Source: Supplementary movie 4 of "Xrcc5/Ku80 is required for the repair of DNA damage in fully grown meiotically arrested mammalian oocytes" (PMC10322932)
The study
The authors delete Xrcc5, which encodes Ku80, a component of the nonhomologous end-joining DNA repair pathway, only in mouse oocytes (Xrcc5-cKO; Gdf9-Cre). They expose fully grown, meiotically arrested germinal vesicle (GV)-stage oocytes to etoposide, which causes DNA double-strand breaks, and compare them with wild-type oocytes.

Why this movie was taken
It belongs to a series of in vitro maturation movies of both genotypes at 0, 5, 10, 50 or 100 µg/ml etoposide. This one shows Xrcc5-cKO oocytes given 5 µg/ml etoposide for 3 h while IBMX held them in arrest, then released from arrest and filmed. Single bright-field panel, greyscale, with a group of isolated, denuded oocytes in one field; no coloured marker is visible in the frames supplied. Images were taken every 5 min; many frames in the file are repeats. No clock or scale bar is visible in those frames, so the exact start, end and scale are not known.

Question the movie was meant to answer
After this treatment and release from arrest, do these oocytes mature, with what timing, and does their morphology change?

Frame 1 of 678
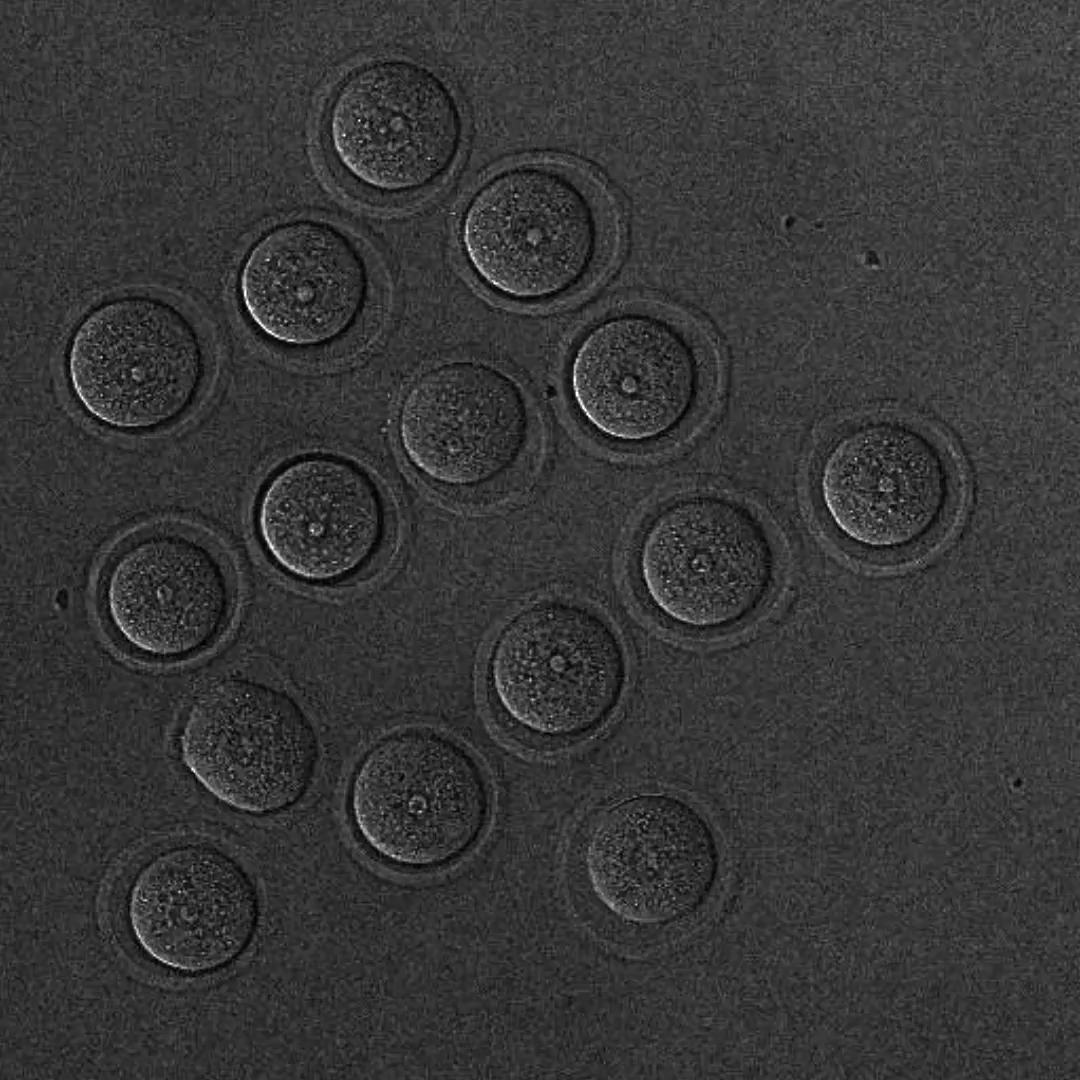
Fifteen fully grown mouse oocytes lie free of cumulus cells, each inside its zona pellucida with a perivitelline space around a granular cytoplasm. Most are still in prophase I arrest: a single round nucleolus, the landmark of an intact germinal vesicle, stands out near the cell centre. In about three oocytes it is not clear, and one of these is flattened along one side. They may lie out of focus or already have lost the envelope; one frame cannot tell. No polar body is evident.

In the follicle, high cAMP holds CDK1–cyclin B inactive, and IBMX copies this by blocking phosphodiesterase. Once it is washed out, cAMP falls, CDK1 activates, and wild-type oocytes usually break down the germinal vesicle within a couple of hours. They then build a spindle, move it to the cortex and extrude a first polar body many hours later.

These oocytes lack Ku80, which caps broken DNA ends to start end joining, and they have just had etoposide, which traps topoisomerase II on cut DNA. Oocytes have a rather weak G2/M damage checkpoint, so the movie asks whether unrepaired breaks delay envelope breakdown, block polar body extrusion or change cell shape. The breaks themselves are invisible here; nucleolus loss and polar bodies are the readouts.

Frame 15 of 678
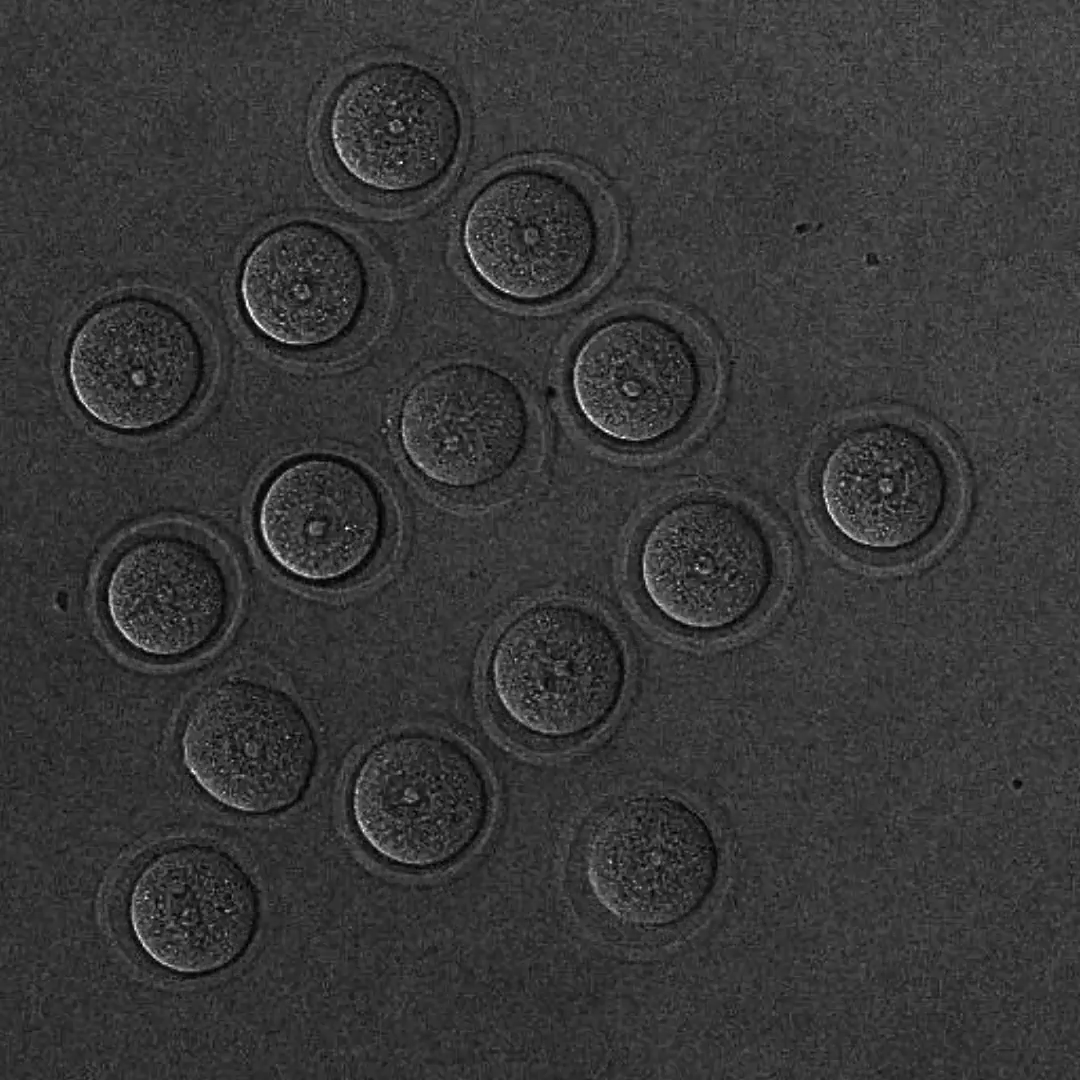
The oocytes are still held in prophase I, with no convincing sign that any has entered meiosis I. A nucleolus remains visible near the centre of most cells. In a few, such as the oocyte just above the lower middle of the group, it fades and returns between neighbouring images, so it has drifted through focus rather than dissolved.

The same applies to the uncertain cells in the first note. The central oocyte now shows a small rounded body off-centre, and the flattened one a faint body near its middle, so both probably still have a germinal vesicle. The third remains unclear.

Some nucleoli shift slightly within their cells, perhaps because the cytoskeleton jostles the nucleus, as known from other mouse oocytes. No polar body or new shape change appears. CDK1 has probably not yet crossed its activation threshold. Only about 20 minutes have passed, counting distinct images at 5 minutes each, so this is too early to infer a checkpoint delay.

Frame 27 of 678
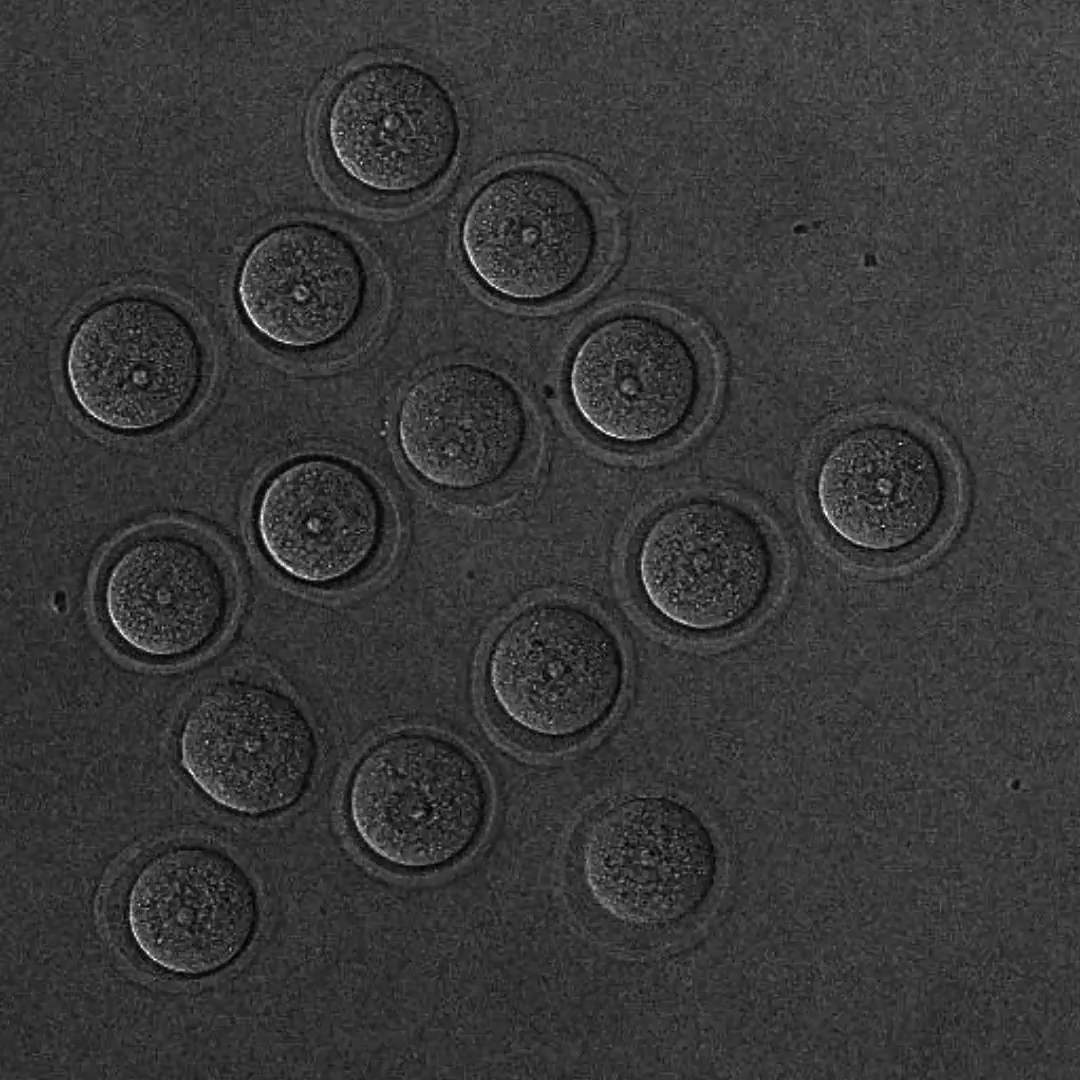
Nearly all the oocytes remain in prophase I arrest: a single nucleolus is still recognisable in most, no polar body has formed, and the cells keep their outlines. The central oocyte now shows its off-centre body more clearly, which strengthens the earlier reading that its germinal vesicle is intact.

One candidate to watch is the oocyte between the rightmost cell and the lower-middle one. Its nucleolus was distinct, then faded and is now barely separable from the granular cytoplasm. This could be the start of nucleolar disassembly as CDK1 rises, but a nucleolus drifting out of focus would look the same, so I would not score breakdown yet.

The strongest movement is in the oocyte beside the flattened one, on the side of the lower-middle cell. Its round nucleolus slides about a sixth of the cell's diameter within 10 minutes, so the nucleus is being displaced or turned, or the nucleolus is moving inside it. In the flattened oocyte's bottom-row neighbour the shift is only about a twentieth.

About 35 minutes have passed since the first frame, so persistent nucleoli do not yet show a damage-induced delay.

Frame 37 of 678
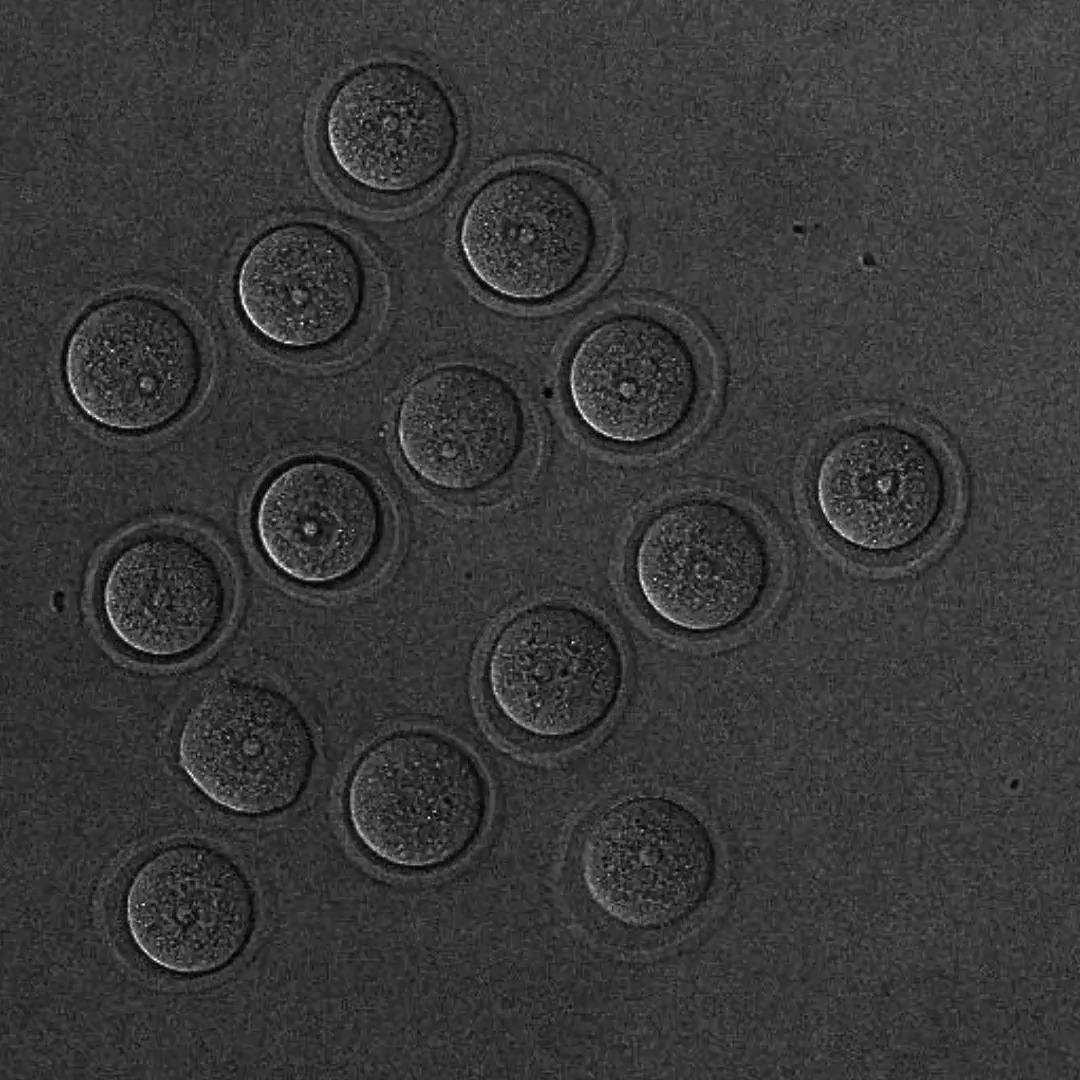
The oocytes mostly remain in prophase I, but one or two may be starting to leave it. The best candidate lies beside the flattened oocyte, on the side of the lower-middle cell: its nucleolus was distinct at the start of this interval, faded, and cannot be picked out in the last images. The topmost oocyte's nucleolus has also dimmed, though a trace persists. CDK1-driven nucleolar disassembly and envelope breakdown would look like this, but so would drift out of focus, so I would wait to see whether they stay lost.

The earlier candidate weakens as a breakdown event, because its nucleolus became distinguishable again before dimming. The flattened oocyte now has a clear nucleolus, and the remaining uncertain cell shows a faint round body, so both probably still hold a germinal vesicle. In the leftmost oocyte the intact nucleolus has moved slightly toward the cortex.

No polar body or new shape change has appeared, and a damage-induced delay cannot yet be judged.

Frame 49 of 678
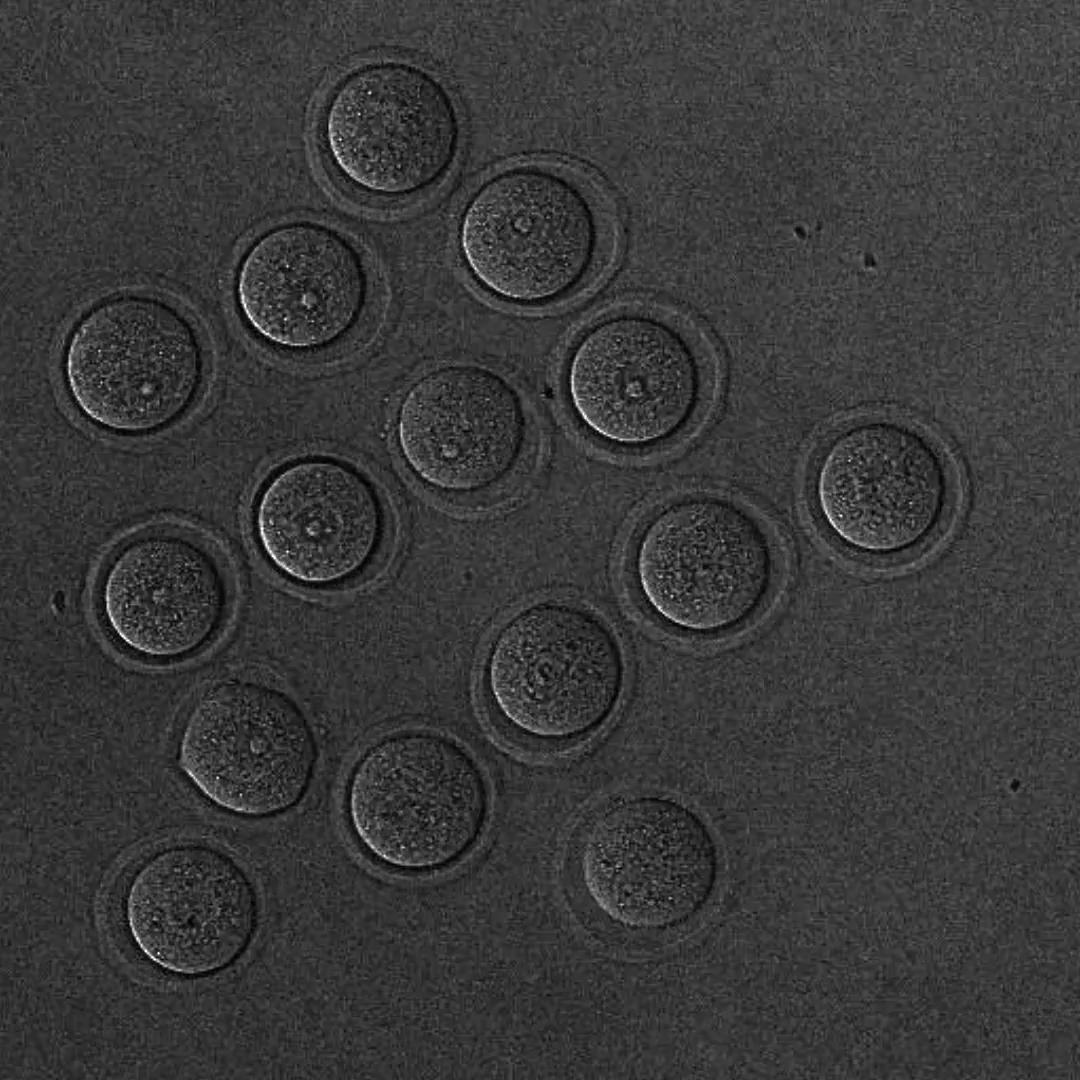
Meiotic resumption now looks under way in part of the group, about an hour into the movie, with oocytes leaving prophase I asynchronously. The rightmost oocyte gives the best evidence: its sharp nucleolus dims over about 10 minutes and can no longer be picked out, while other cells' nucleoli stay crisp. Its neighbour toward the lower-middle cell loses its own at the same time, so this early candidate now counts as probable breakdown. The topmost oocyte has lost its last trace, and the nucleolus is also no longer distinct in the lower-right cell or the flattened oocyte's bottom-row neighbour. The candidate beside the flattened oocyte stays blank, which supports breakdown there too.

With about six cells losing this landmark together, focus drift alone is less likely. Rising CDK1–cyclin B activity is probably dismantling the nucleolus and envelope, so 5 µg/ml etoposide without Ku80 does not hold every oocyte in arrest. Eight still keep a nucleolus, including the leftmost, central and flattened cells, and the lower-middle cell is ambiguous. Whether they are delayed or just slower needs the wild-type comparison. No polar body has formed.

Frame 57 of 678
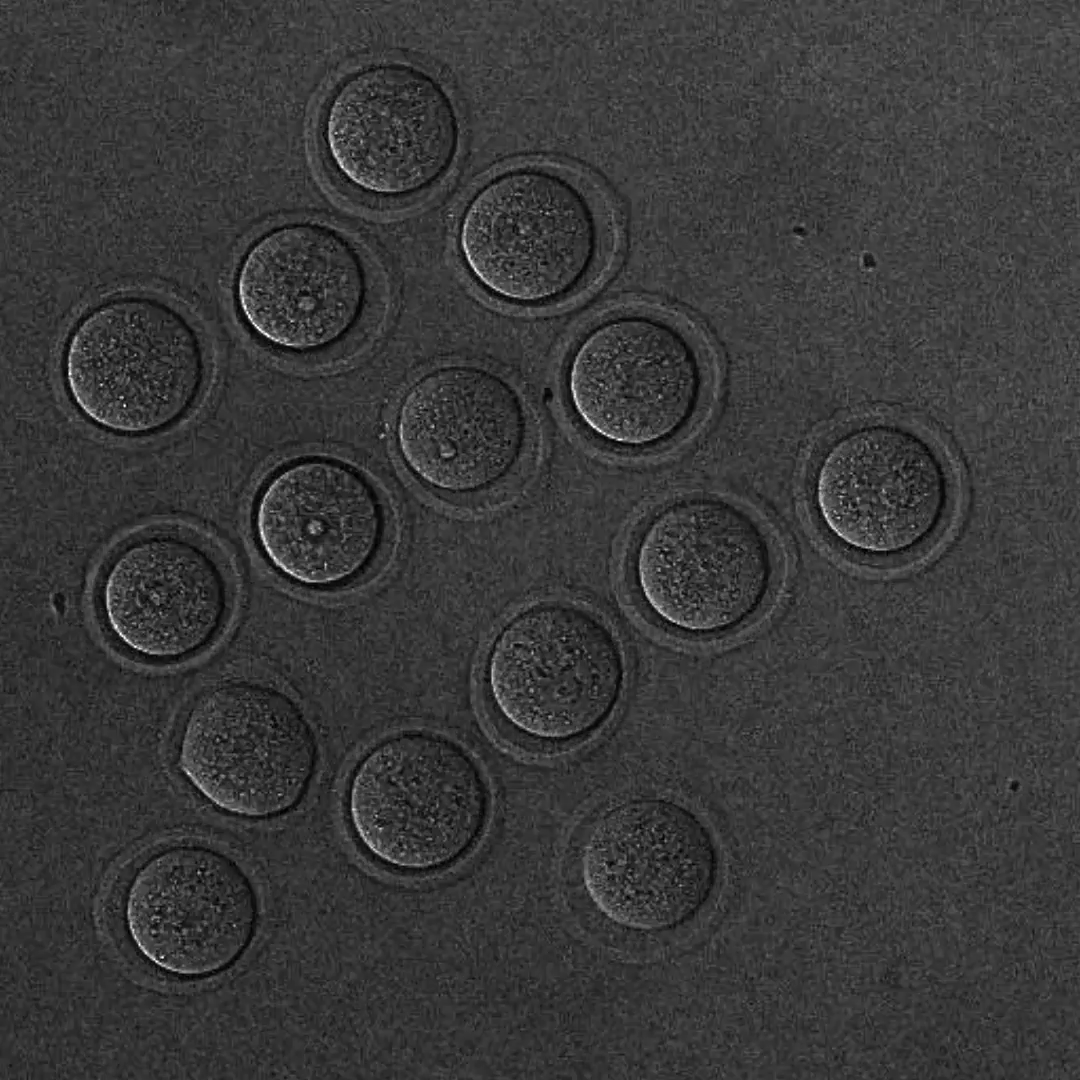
Meiotic resumption is spreading through the group: three more oocytes have probably broken down their germinal vesicles. The leftmost and flattened cells lose their nucleoli early in this interval, and the central oocyte's upper-right neighbour, still crisp at that point, loses its own soon after. None returns, and the cells scored earlier also stay blank, which strengthens breakdown over focus drift. The central oocyte shows the contrast: its nucleolus dims, then sharpens again, so its nucleus is still intact.

Each loss takes at most a few images, whereas the group is spread out in time. This fits a switch-like rise in CDK1–cyclin B, known from other work to be driven by feedback through CDC25B and WEE1B, with each cell reaching threshold separately. Four oocytes clearly keep a nucleolus; in the topmost cell's lower-right neighbour it has faded to a trace, and the lower-middle cell is ambiguous.

Unrepaired breaks, if present, are therefore not blocking entry in most cells. No polar body or new shape change is visible.

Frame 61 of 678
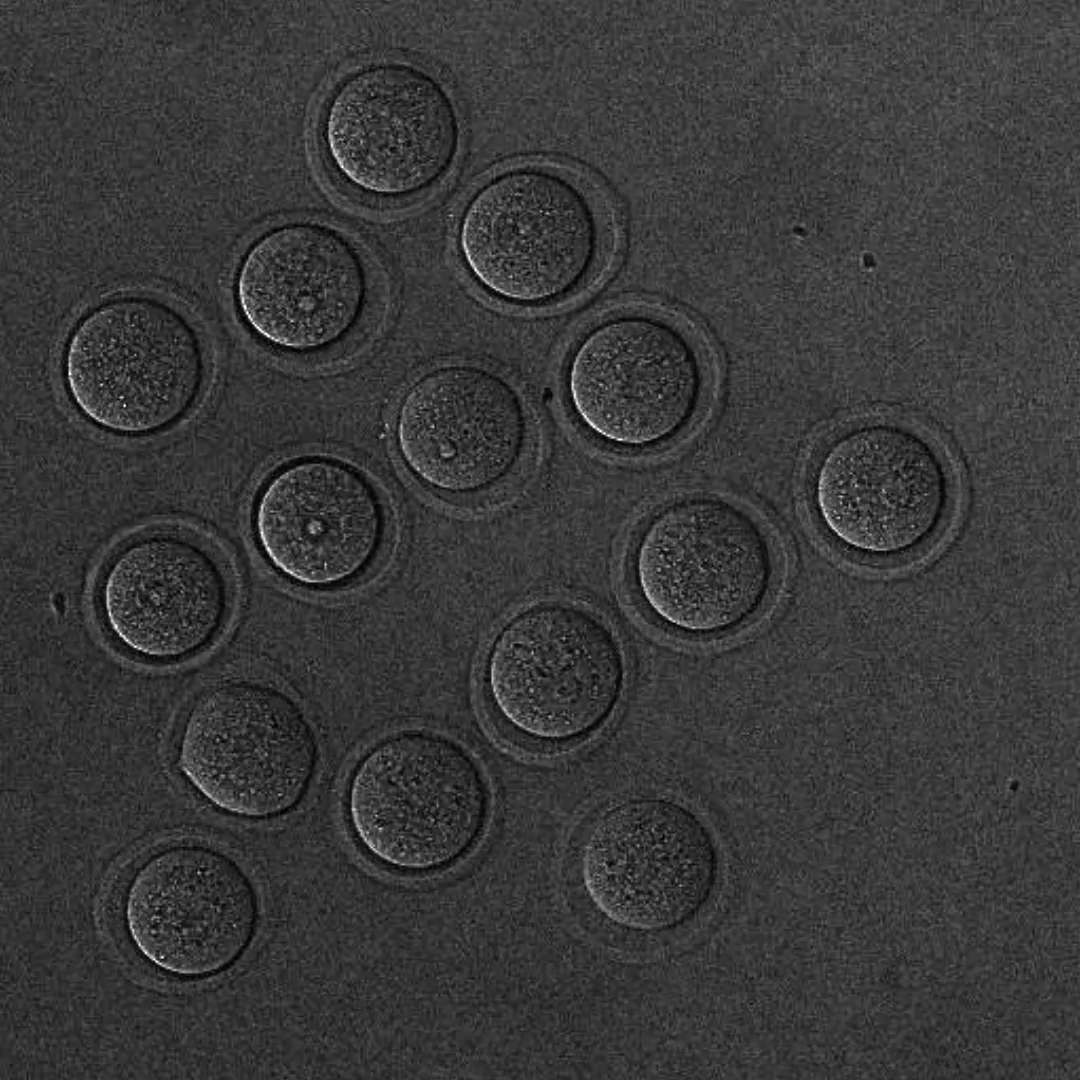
The oocytes have had no time to change here: the frames repeat one and the same image, so nothing biological can be read from this step and slight differences are compression. About 70 minutes into the movie the group is therefore still mixed. The central oocyte, its upper-left and lower-left neighbours and the cell just above the flattened oocyte keep a nucleolus, so these four still have an intact nucleus. The topmost cell's lower-right neighbour has only a trace, and the lower-middle cell, with its coarse, patchy cytoplasm, stays ambiguous.

The other nine have probably broken down their germinal vesicles. They are probably condensing chromosomes and starting to build a spindle, but neither is resolved here. The four holdouts cannot yet be called checkpoint-arrested, because about an hour is a normal time for mouse oocytes to resume (PMC4659839). No polar body or shape change is visible.

